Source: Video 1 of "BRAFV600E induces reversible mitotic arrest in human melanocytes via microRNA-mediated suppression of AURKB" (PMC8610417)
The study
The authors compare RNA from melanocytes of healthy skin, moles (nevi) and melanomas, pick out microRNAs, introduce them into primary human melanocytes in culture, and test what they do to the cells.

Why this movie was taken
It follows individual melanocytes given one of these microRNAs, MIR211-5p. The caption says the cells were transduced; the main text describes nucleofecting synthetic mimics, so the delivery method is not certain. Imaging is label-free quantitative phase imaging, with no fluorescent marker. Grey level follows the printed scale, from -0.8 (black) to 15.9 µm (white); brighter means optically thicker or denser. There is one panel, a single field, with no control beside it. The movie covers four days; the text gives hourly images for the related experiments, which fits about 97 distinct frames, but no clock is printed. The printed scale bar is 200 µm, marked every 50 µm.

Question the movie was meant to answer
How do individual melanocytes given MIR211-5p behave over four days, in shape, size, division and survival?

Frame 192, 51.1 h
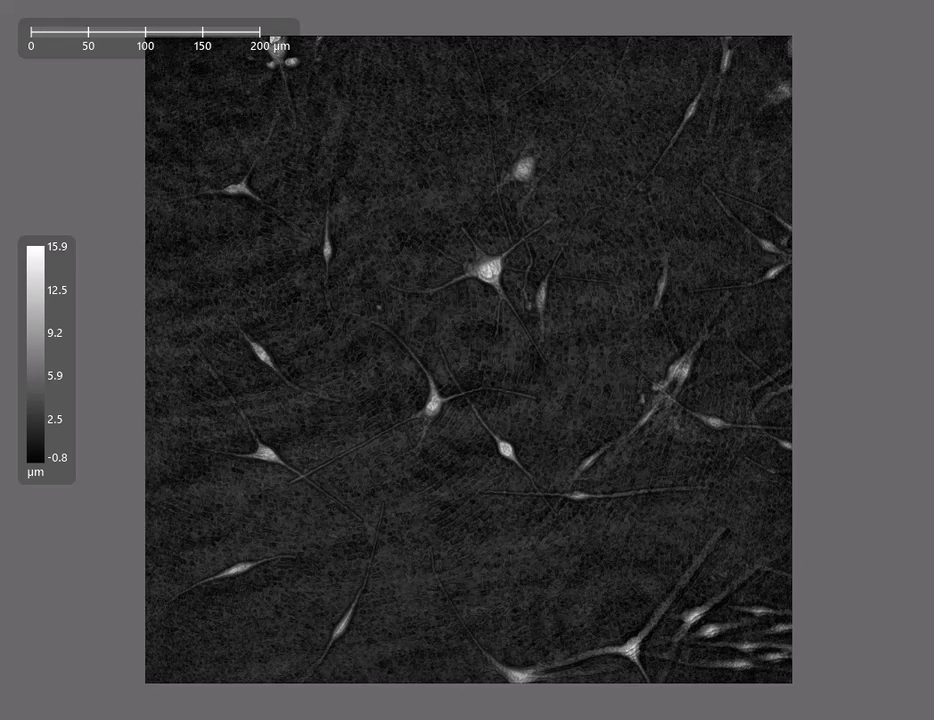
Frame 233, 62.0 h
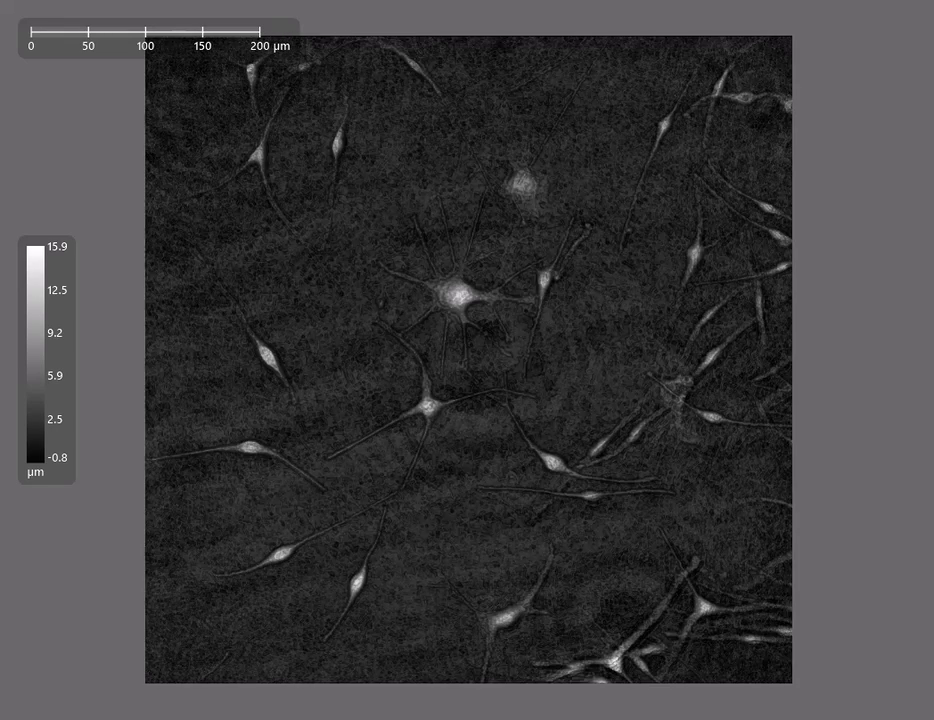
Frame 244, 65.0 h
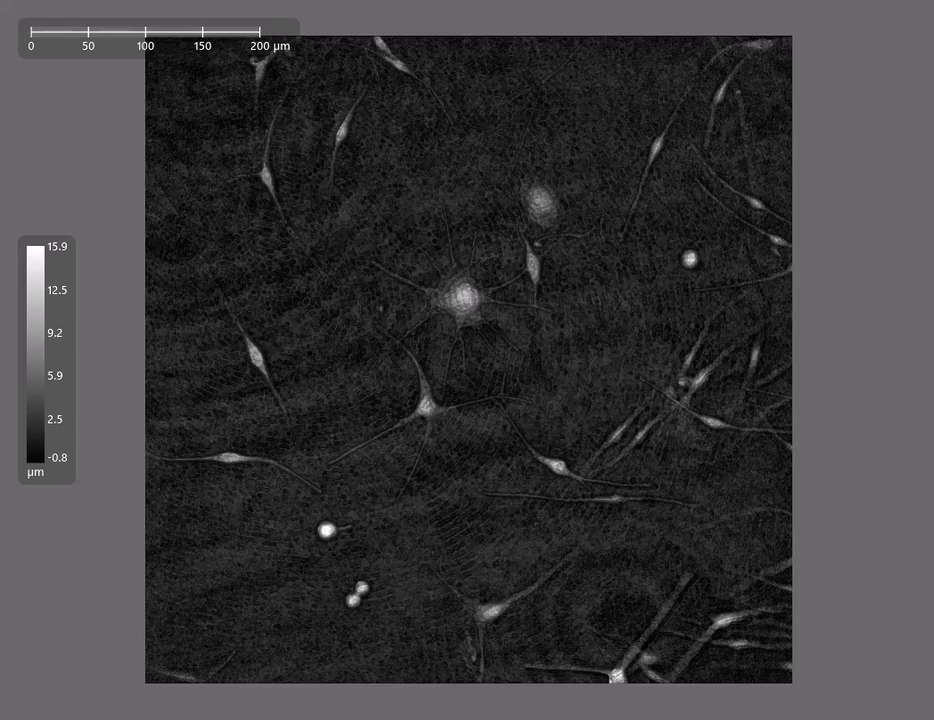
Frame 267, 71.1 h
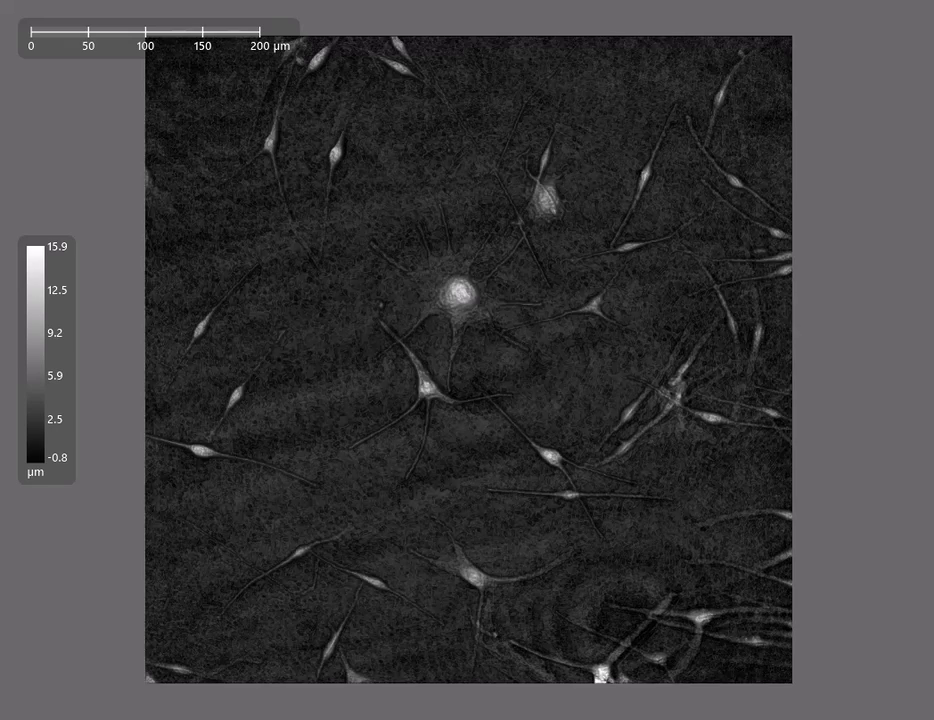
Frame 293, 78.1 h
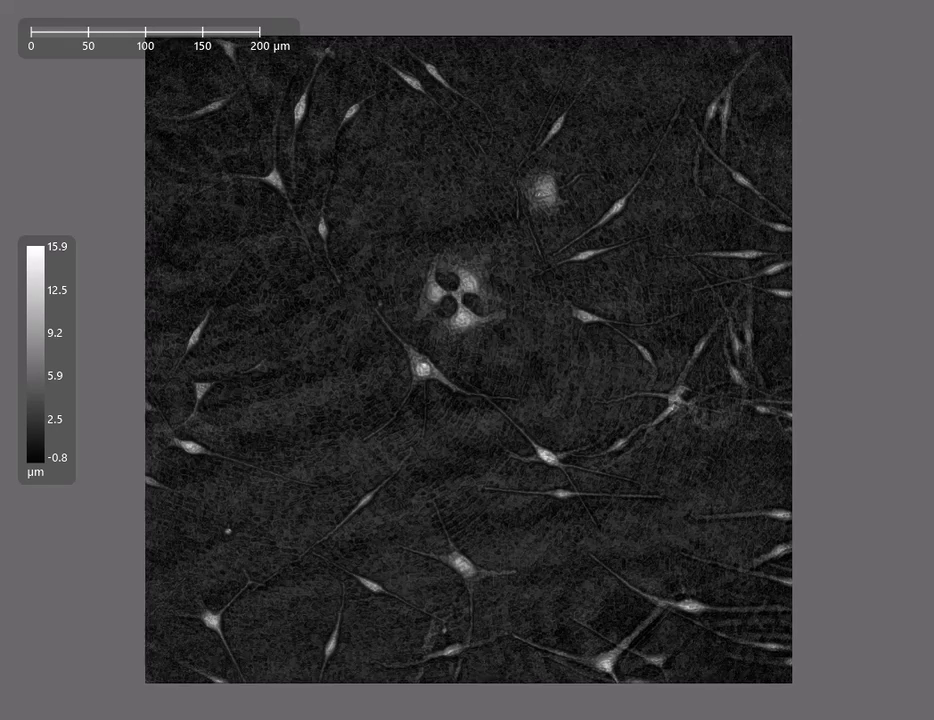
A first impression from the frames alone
A growing, flattened, star-shaped cell that looks arrested still enters mitosis. Frames: this cell goes without dividing from at least 10 h to 77.0 h, gains more than threefold in integrated optical thickness (notes), and becomes a thick-centred body with a thin skirt and about ten radiating dendrites. It then withdraws them, rounds and cleaves three ways. Established: enlarged, flat, undivided cells are often read as senescent, and polyploid cells with extra centrosomes can divide multipolarly. Inference: this is growth uncoupled from division, either a long G2 or a genome-doubled cell, and the arrest is reversible. Scoring arrest by shape alone would have misclassified it.

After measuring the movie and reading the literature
Undivided giant melanocyte keeps growing, then divides three ways
One pigment cell given MIR211-5p went 77 hours with no visible division, grew more than fourfold, flattened into a star, and then rounded up and split three ways, so in this one cell a flat, undivided look did not mean it had permanently stopped cycling.

What could not be tested comes first. The movie has no DNA, nuclear or centrosome marker and no control field, and hourly images could miss a failed mitosis. Ploidy, arrest, reversibility and a microRNA cause are therefore inference.

What is seen, in one cell, is solid. The movie holds 97 distinct images, about one per hour. Followed back from its mitosis, the central cell is one body to the first image. It is isolated in the first three, and its mass never falls by more than 15% in one step, so no completed division was missed. Over 77 hours its integrated optical thickness, a proxy for biomass, climbs from about 1480 to 6300 µm3, and to at least 6859 when round and partly clipped. Doubling takes 33-39 h at three thresholds, with a near-stall at 40-52 h. A fixed circle gives similar totals just before and after rounding, so flattening did not create the gain. The spindle becomes a star with a thin skirt, rounds within an hour and splits three ways.

One normal neighbour gives scale: visible from 43 h, it divides in two after 66 h with a mass of about 1444 at mitosis. The central cell had that mass when filming began and divided at more than four times it. A genome doubled by a failed mitosis is the most economical reading. It fits the tripolar split, the paper's fall in AURKB and its raised 4N and >4N fractions. A long G2 is less likely but open.

Counts speak against a general rule. Of four long-undivided cells that I picked by hand, one entered mitosis. Of two flat ones, the other shrank to a compact body without dividing; the branched cell hardly grew, and a large cell at the top left the field. Large undivided cells are not unusual here. And since this cell kept gaining mass, its "arrest" was only a reading of its shape.

The paper shows this cell's tripolar mitosis in Figure 1-figure supplement 1, but I did not find its earlier history. One late "progeny" arrowhead there appears to mark the second flat cell, present about 45 h before the division; the third daughter moved left.

Nearest in print, multinucleated, senescent-looking mouse melanocytes were filmed budding off dividing cells. Aurora B-inhibited cells grow through undivided cycles, and tetraploid cells usually re-enter mitosis. What is left as new is one hourly mass record: a new case of a known kind.

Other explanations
1. One long G2 at normal ploidy, with poles splitting after the delay (about 15%). For: no failed mitosis seen. Against: at least 4.6-fold growth and three poles.
2. A failed mitosis within the hourly gaps during the movie, perhaps near the u40-52 pause (about 35%, a subset of the best explanation). For: the peer is round in only one image. Against: no rounded or bilobed image of the target before u77.
3. Tracking swap or fusion (about 3%). Against: isolated at u0-u2, no mass jump above 1.23-fold. Remaining weakness: neighbour of similar mass at u34-40.
4. Apparent mass gain from flattening or focus (under 5%). Against: similar mass flat and round.
5. Death instead of mitosis (under 2%). Against: three spreading, motile daughters.
6. Donor or culture heterogeneity not caused by MIR211-5p: cannot be excluded without a control.

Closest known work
PMC8610417 (source, opened): same cell's tripolar mitosis and a genome-doubling reading; lacks its growth history.
PMC4650540 (opened; nearest outside the source): time-lapse of large multinucleated N-RAS61K melanocytes that look senescent and then undergo asynchronous cytokinesis, budding small mononuclear cells. Same: large melanocytes thought arrested divide abnormally. Differs: mouse melan-a cells, oncogene, weeks, budding not rounding and tripolar cleavage, no mass curve.
PMC7355023 (opened): Aurora B-inhibited L1210 cells grow exponentially through undivided cycles. Differs: leukaemia cells, drug, DNA measured.
PMC3208627 (opened): most tetraploid cells enter mitosis (about 90%), some split multipolarly. Differs: cytochalasin, not melanocytes.
PMC4562906 (opened): Ras fibroblasts become large, flat and multinucleate after slippage; reported as arrested.
PMC9287415 (opened): BRAF-V600E causes tetraploidy by cytokinesis failure.
PMC9368617, PMC7504443, PMC11711630: abstract openings only.
Left as new: an hourly mass record of one human melanocyte through growth, flattening and tripolar mitosis.

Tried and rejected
Automatic dendrite count: not above background. Mother of the three-body division at u31 that gave the second flat cell: not visible in the crop at u30, so its polarity is left open. Fixed-circle mass at u78: inflated by halos and neighbours. Segmented daughters at u79 sum to 9250, above the mother; attributed, not proven, to clipping at u77 and a lower threshold, so mass conservation through division is not established. Peer tracking wobbles at about u48-53; only its start and mitosis values are used. Exponential against linear growth: modest difference and a 12 h pause, so "exponential" is approximate. "Largest cell in the field" dropped: a neighbour was already above 3000 at u4.

